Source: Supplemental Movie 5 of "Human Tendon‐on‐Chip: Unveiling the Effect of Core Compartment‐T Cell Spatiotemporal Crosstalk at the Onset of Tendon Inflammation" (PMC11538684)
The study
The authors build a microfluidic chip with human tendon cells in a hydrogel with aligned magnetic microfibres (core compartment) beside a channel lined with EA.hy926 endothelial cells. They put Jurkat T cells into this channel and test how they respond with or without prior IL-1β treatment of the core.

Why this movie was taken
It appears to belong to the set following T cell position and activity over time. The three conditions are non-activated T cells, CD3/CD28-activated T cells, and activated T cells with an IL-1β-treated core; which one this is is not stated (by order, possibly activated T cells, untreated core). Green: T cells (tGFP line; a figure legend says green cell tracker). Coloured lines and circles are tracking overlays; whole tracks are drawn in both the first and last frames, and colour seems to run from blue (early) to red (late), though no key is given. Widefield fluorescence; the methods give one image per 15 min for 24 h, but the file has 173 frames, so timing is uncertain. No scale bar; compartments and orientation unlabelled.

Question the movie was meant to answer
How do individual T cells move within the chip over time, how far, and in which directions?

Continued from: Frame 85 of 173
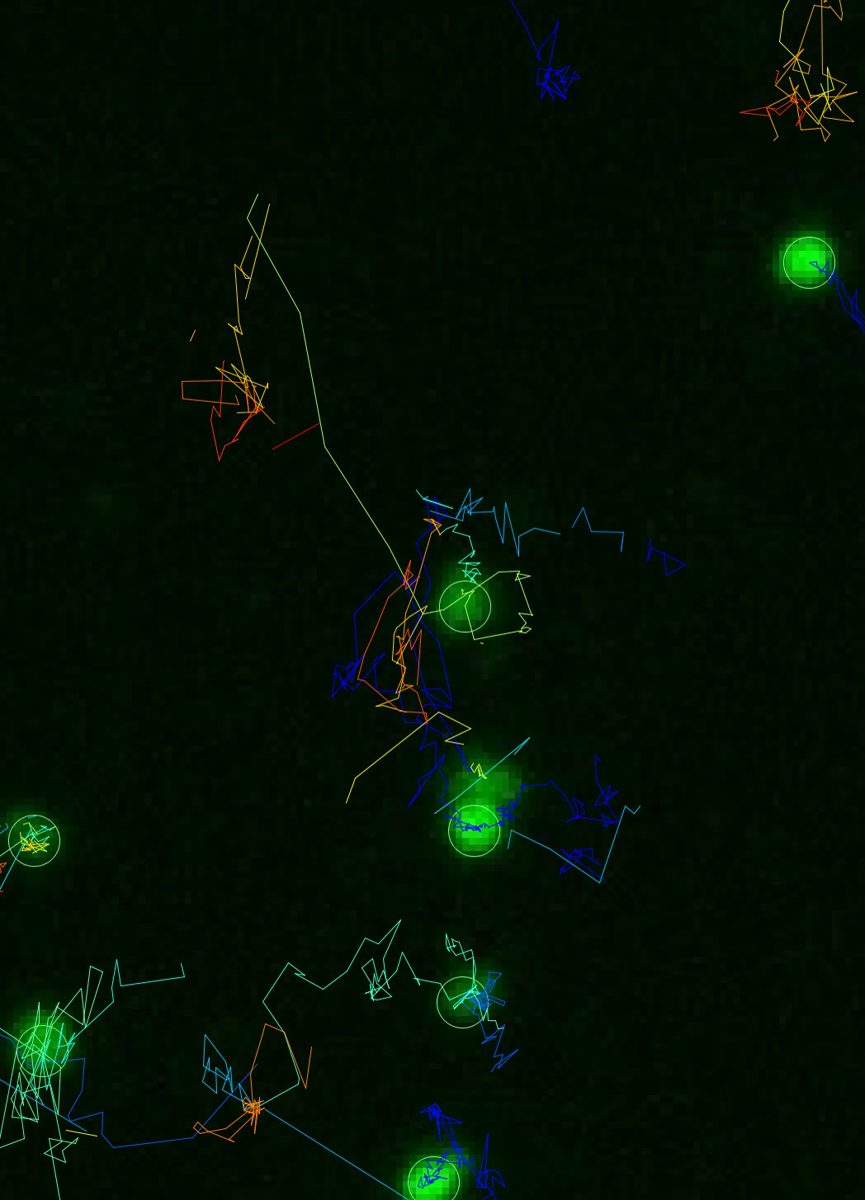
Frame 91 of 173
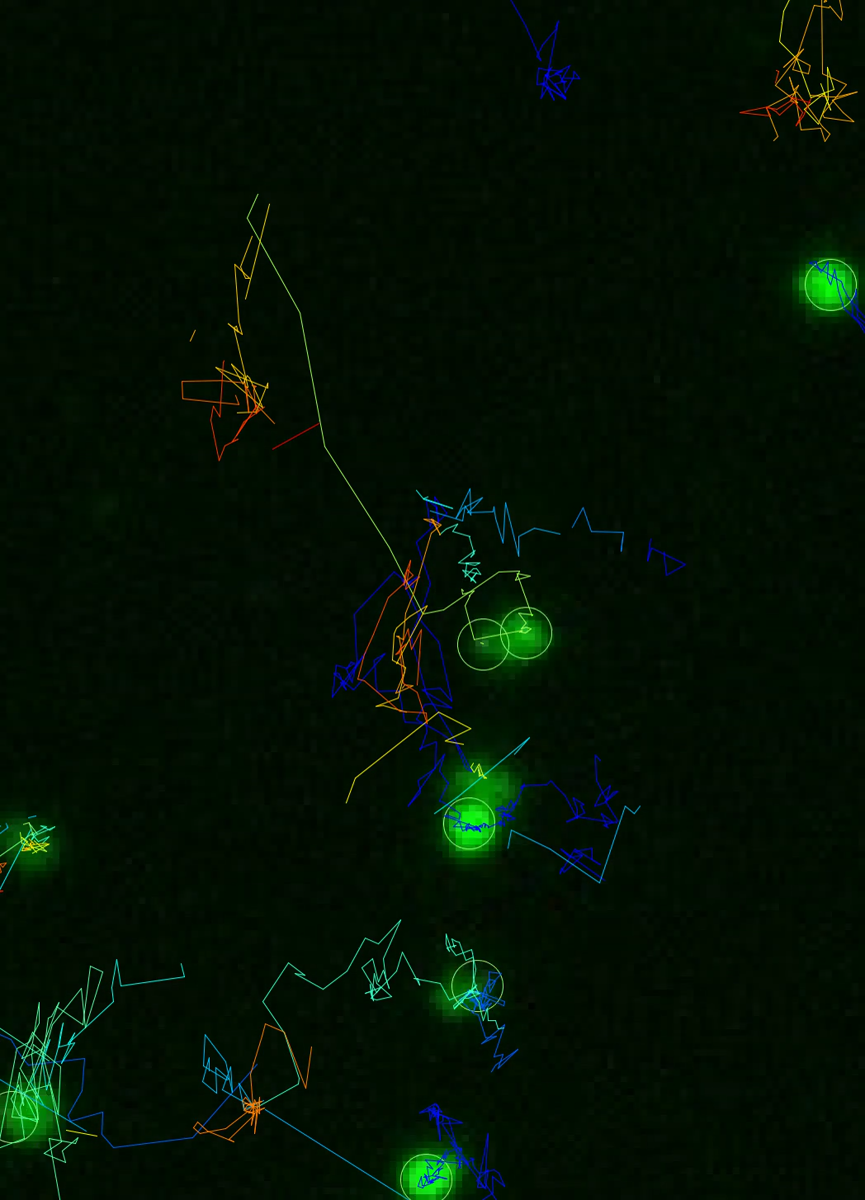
The dim upper T cell relocates abruptly rather than creeping. Between frames 85 and 86 its brighter body shifts about one diameter sideways, then holds that place through frame 91. A dimmer lobe stays where the body was not: it was already faintly visible below the cell at frame 85 and now lies beside it. The body seems to swing around an anchored point, perhaps its own adhesive rear or a second, dimmer T cell. The images cannot separate these, and the intermittent second tracking circle does not prove two cells.

The shuttling cell moves out about one diameter by frame 86, returns by frame 88, and goes out again at frame 90. This repeat supports confinement or a flexible attachment. The bright edge cell gives back about half a diameter, mostly after frame 89, roughly along its earlier route.

Both pairs hold their positions. The lower dim cell barely moves; its track mostly jumps between ends of a blurred shape, so its measured path probably overstates its crawling.

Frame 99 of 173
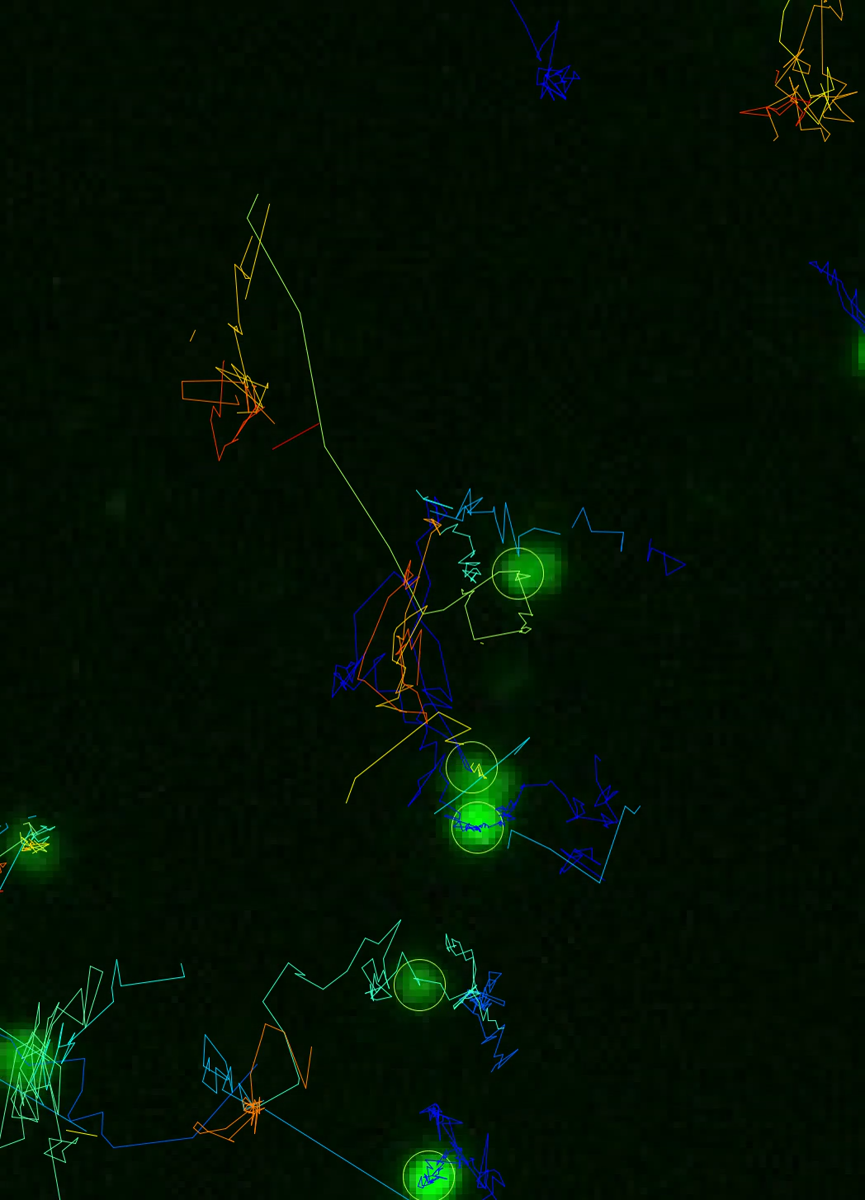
The dim upper T cell holds its place through about frame 98, then jumps roughly one diameter away from the touching pair by frame 99. Its neighbouring lobe fades, and a faint patch remains separate below as the body leaves. This weakens my idea of a body pivoting on its own anchored rear and favours a second cell moving out of focus, although material shed from a retracting rear remains possible. The move also reverses the cell's earlier creep toward the pair, giving no support for attraction.

The lower dim cell stops flickering between the ends of a blurred shape and relocates as one compact body. It covers about one diameter, mostly between frames 94 and 98, so this movement is probably genuine crawling. The bright edge cell backtracks along its earlier route until almost out of view, which fits a preferred path or tether.

The shuttling cell now swings over only about one diameter. Both pairs stay attached, and the divergent headings still argue against bulk flow.

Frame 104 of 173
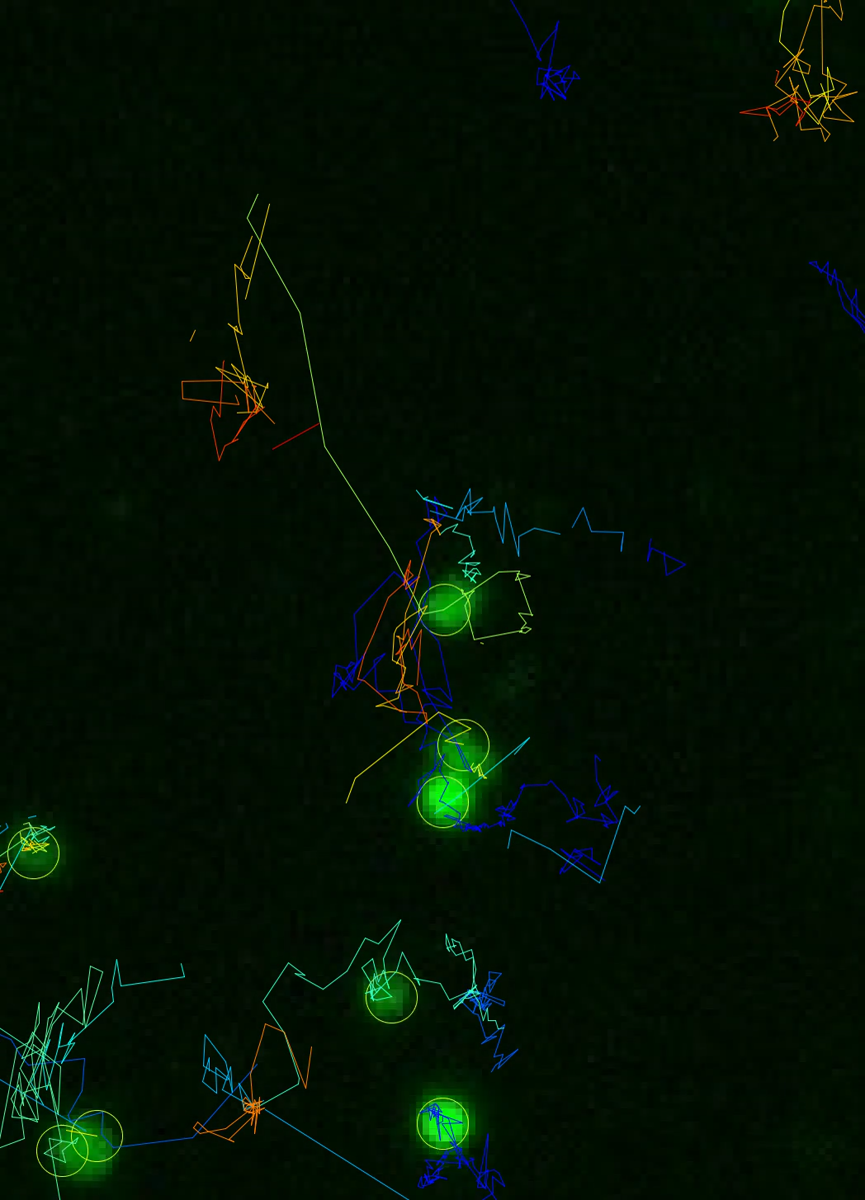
The T cells mostly relocate in brief, separate bursts. The shuttling cell makes the longest move, about two diameters, mostly between frames 99 and 101, then slows. It ends off its recent axis, which weakens a fixed track or tight tether and favours a crawling cell that turns, though slow drift on a loose attachment remains possible. Its two overlapping tracking circles at the end do not establish two cells.

The dim upper cell stays put through frame 103, then jumps well over a diameter back, ending nearer the pair. The faint patch below does not follow it, again favouring a separate object. This reversal is too brief to show attraction.

The touching pair stays in contact as its brighter member shifts less than a diameter, so adhesion probably tolerates small movements. The lowest bright cell moves inward about one diameter, mostly at the end, with no companion now resolved; my claim that it remained paired is no longer supported. The edge cell leaves view by frame 101.

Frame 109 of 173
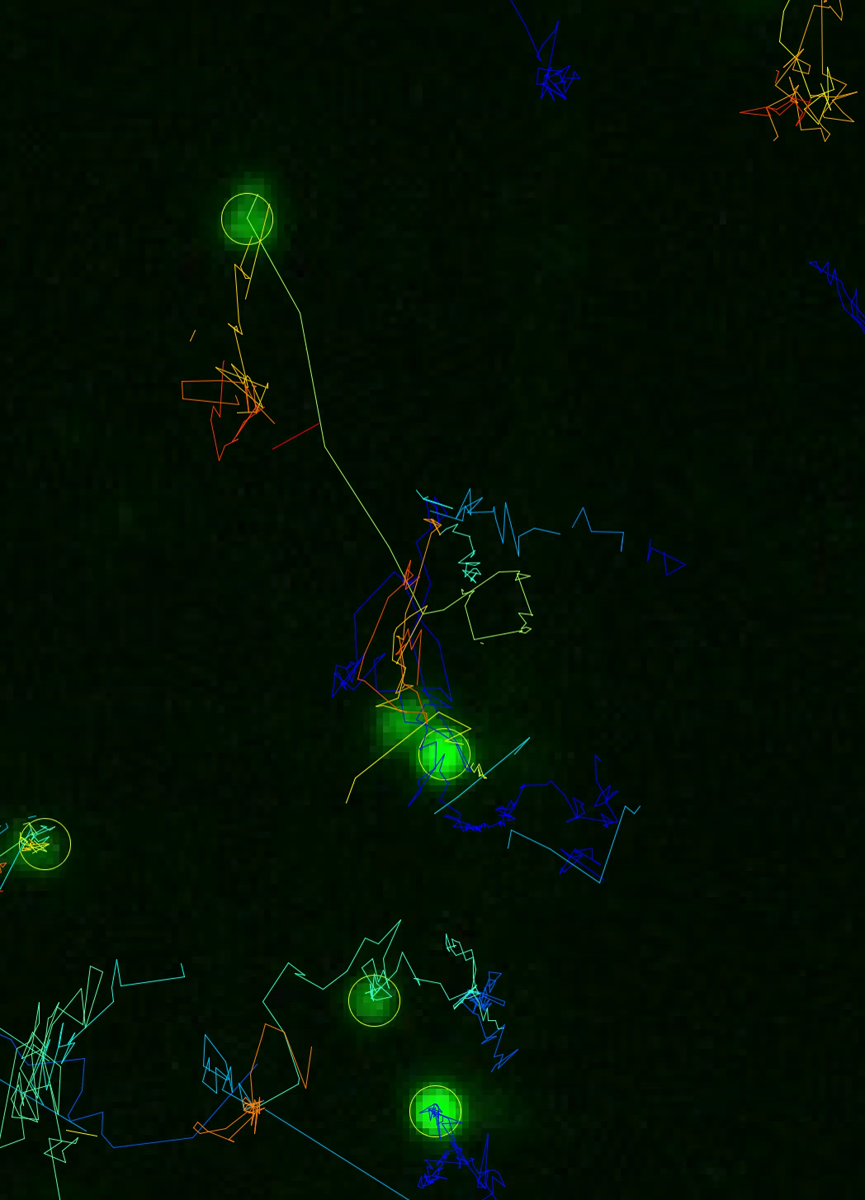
The dim upper T cell breaks out of its local phase and makes the longest run so far, about eight cell diameters away from the pair. It speeds up after frame 105, covers roughly one and a half diameters in the next step and two to two and a half in each one after, and holds nearly one heading through frame 109. It appears at each intermediate position, so this is real displacement rather than a linking error. If frames are 8–15 minutes apart, it moves at only a few micrometres per minute, well below the 13–15 µm/min of chemokine-stimulated activated mouse T cells (PMC2845813), so crawling with sustained actin polarity could account for it.

The run coincides with something physical, however. A faint hazy band has entered from the edge opposite the side cell and sweeps across the field at about one and a half diameters per frame, carrying a weak ghost of each cell at its own level and leaving a darker background behind it. It is probably an optical boundary such as a liquid or air interface; the movie does not identify it. Fluid disturbed by it could have pushed a loosely attached cell, although the runner moves mostly across the band's direction and starts while the band is still several diameters away.

The other T cells do not join the run: the shuttling cell leaves the field in roughly the opposite direction by frame 109, and the lower cells barely move, arguing against uniform flow. The touching pair's brighter cell creeps about one diameter, while its partner swings to the other flank at frame 109, so their contact survives movement.

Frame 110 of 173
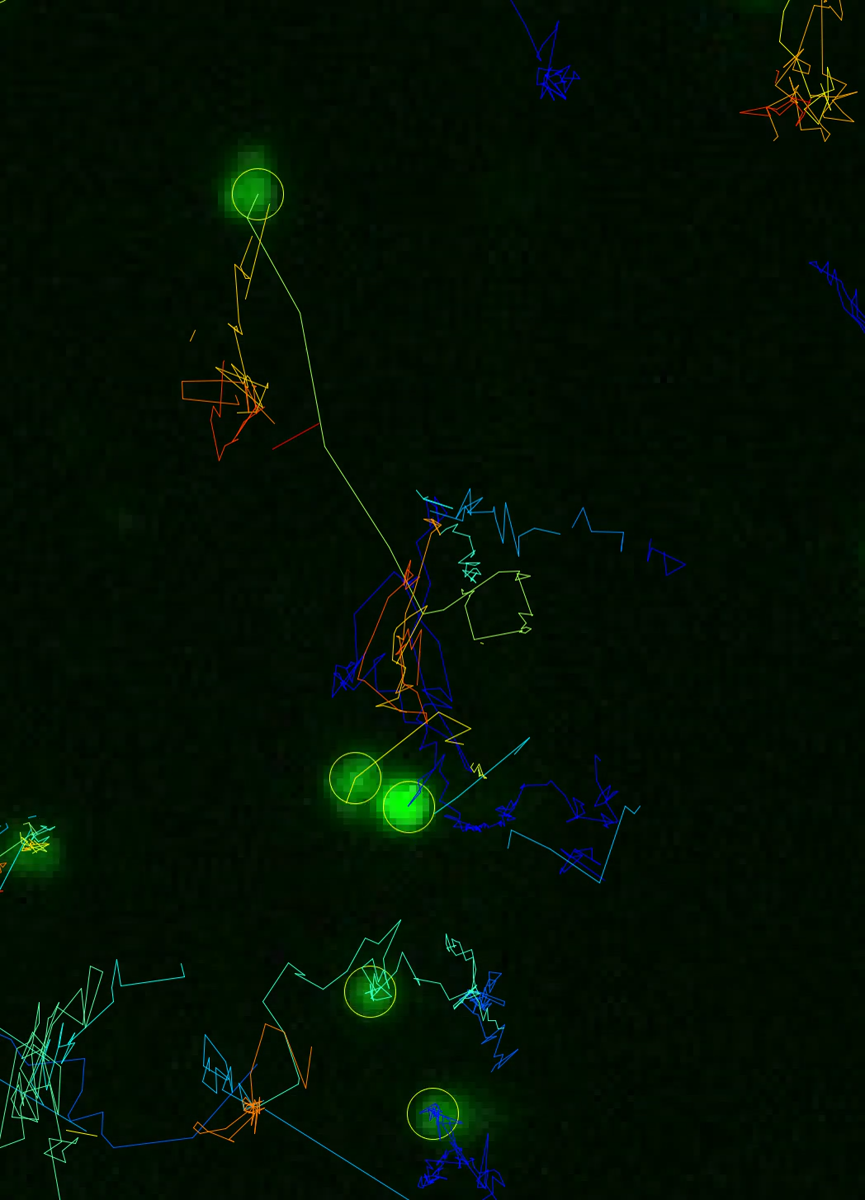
The touching pair now relocates as a unit. Both T cells shift a little over one diameter in the same direction, away from the runner, and the dimmer cell stays on the same flank, only slightly farther out. Contact that survives such a step favours real adhesion over chance overlap. One cell may be towing the other by actomyosin-driven crawling, but the step comes just as the hazy band arrives at the pair, so a loosely attached doublet may instead have been pushed. The lower dim cell and the side cell barely move, which argues against stage drift or uniform flow.

The runner brakes sharply, advancing only about half a diameter after its multi-diameter steps. Its body extends beyond the tracking circle along its heading, perhaps a front still protruding or a second overlapping cell.

The lowest bright cell abruptly falls to less than half its brightness, with a faint smear on the side the band came from. The band has just reached this cell, so the dimming is best explained by the boundary scattering or bending its light, not by the cell leaving or changing shape.

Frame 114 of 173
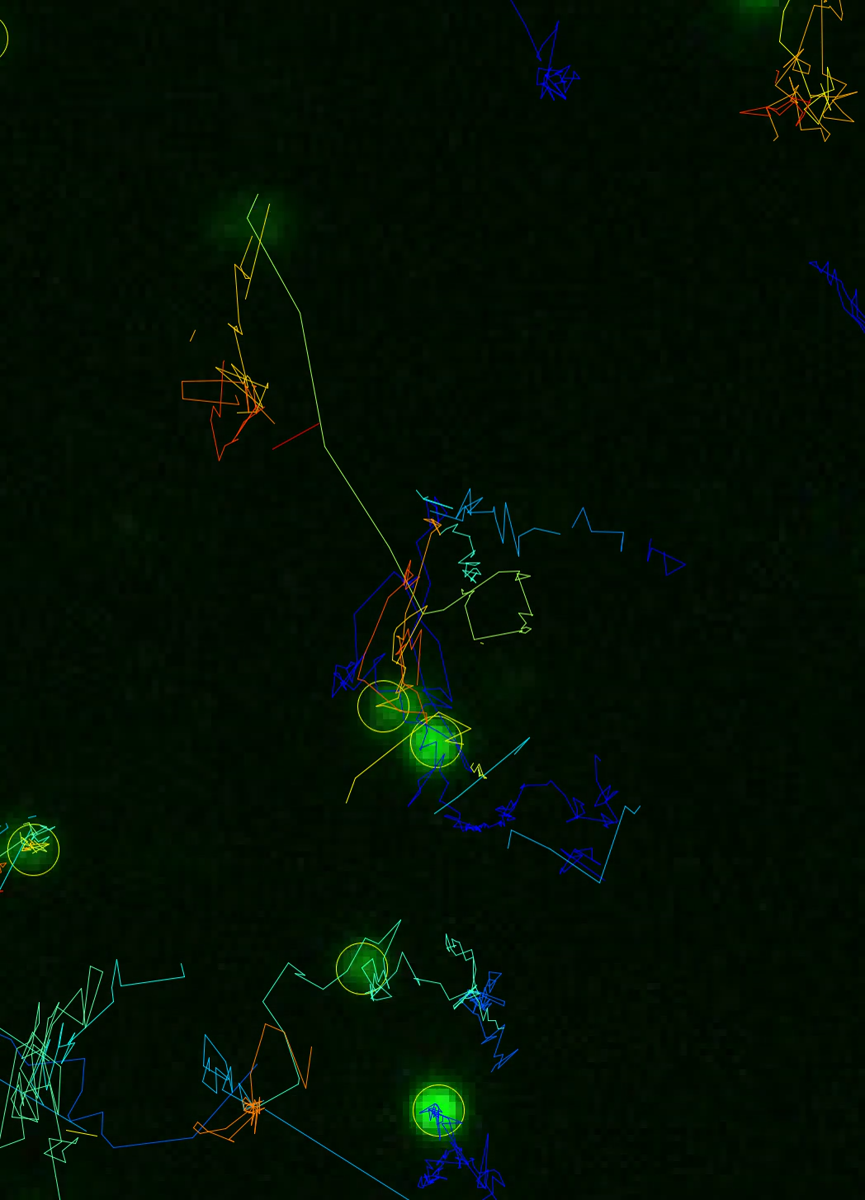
The touching pair turns back toward the runner's side, undoing its last step, so that step did not begin a directed migration. Both T cells are dim at frame 111 as the hazy band crosses them. By frame 112 the brighter cell has recovered, with a faint body above it rather than on its former flank, and it advances a little over one diameter by frame 114, ending close to where it was before the band arrived. Such an out-and-back move fits a loosely attached doublet displaced and released as well as crawling. If the faint body is the same partner, it swung round quickly and reattached, or never let go; the broken track also allows a different cell.

The cells dim one after another in the order of the band's passage: the lowest cell first, then the pair at frame 111, the lower dim cell at frames 111–112, and the runner at frames 113–114. Each drops to roughly a third to two-fifths of its brightness, and those already passed recover to somewhat below their former level. The runner's fading is therefore optical and gives no evidence that it changed height.

The runner does lose its heading. It falls back about two diameters at frame 111 and returns most of the way at frame 112, when it is still fairly bright. The lower dim cell shifts only half a diameter.

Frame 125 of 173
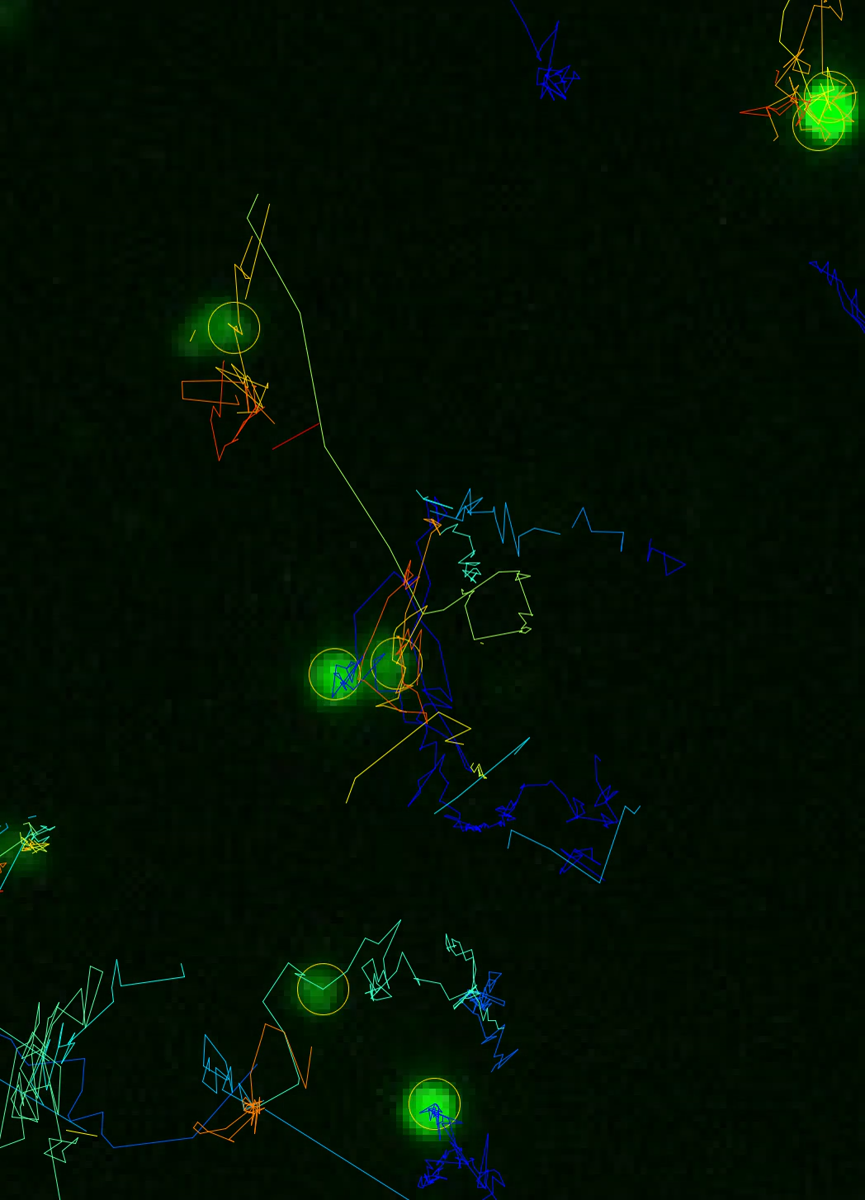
The touching pair now travels as a unit. The brighter T cell covers about two and a half diameters, mostly after frame 118, while its dimmer partner leads until frame 123, then falls to the rear as the brighter cell moves on in a new direction. Their centres stay about one cell diameter apart throughout, which strengthens the case for real, pivoting adhesion. Probably one or both cells crawl and tow the other, though the labelled bodies do not show which pulls.

The hazy band leaves the field at frame 115, dimming the side cell as it goes. The cells it has crossed stay about 10–30% dimmer than before, so part of their lost brightness is optical rather than loss of label. The pair's trip comes after the band has passed, so its arrival cannot have pushed them along directly, although conditions around the cells may have changed.

The runner, bright again by frame 115, backtracks almost two diameters, partly in a quick step between frames 119 and 121. A dim lobe on one flank moves with it, favouring an attached cell or its own extension over a passer-by.

A very bright T cell enters from the edge by frame 118 and moves inward about two diameters. The lower dim cell lingers, then moves one way and reverses, while the lowest bright cell stays put. These opposed headings again argue against flow, drift or a shared chemotactic cue.

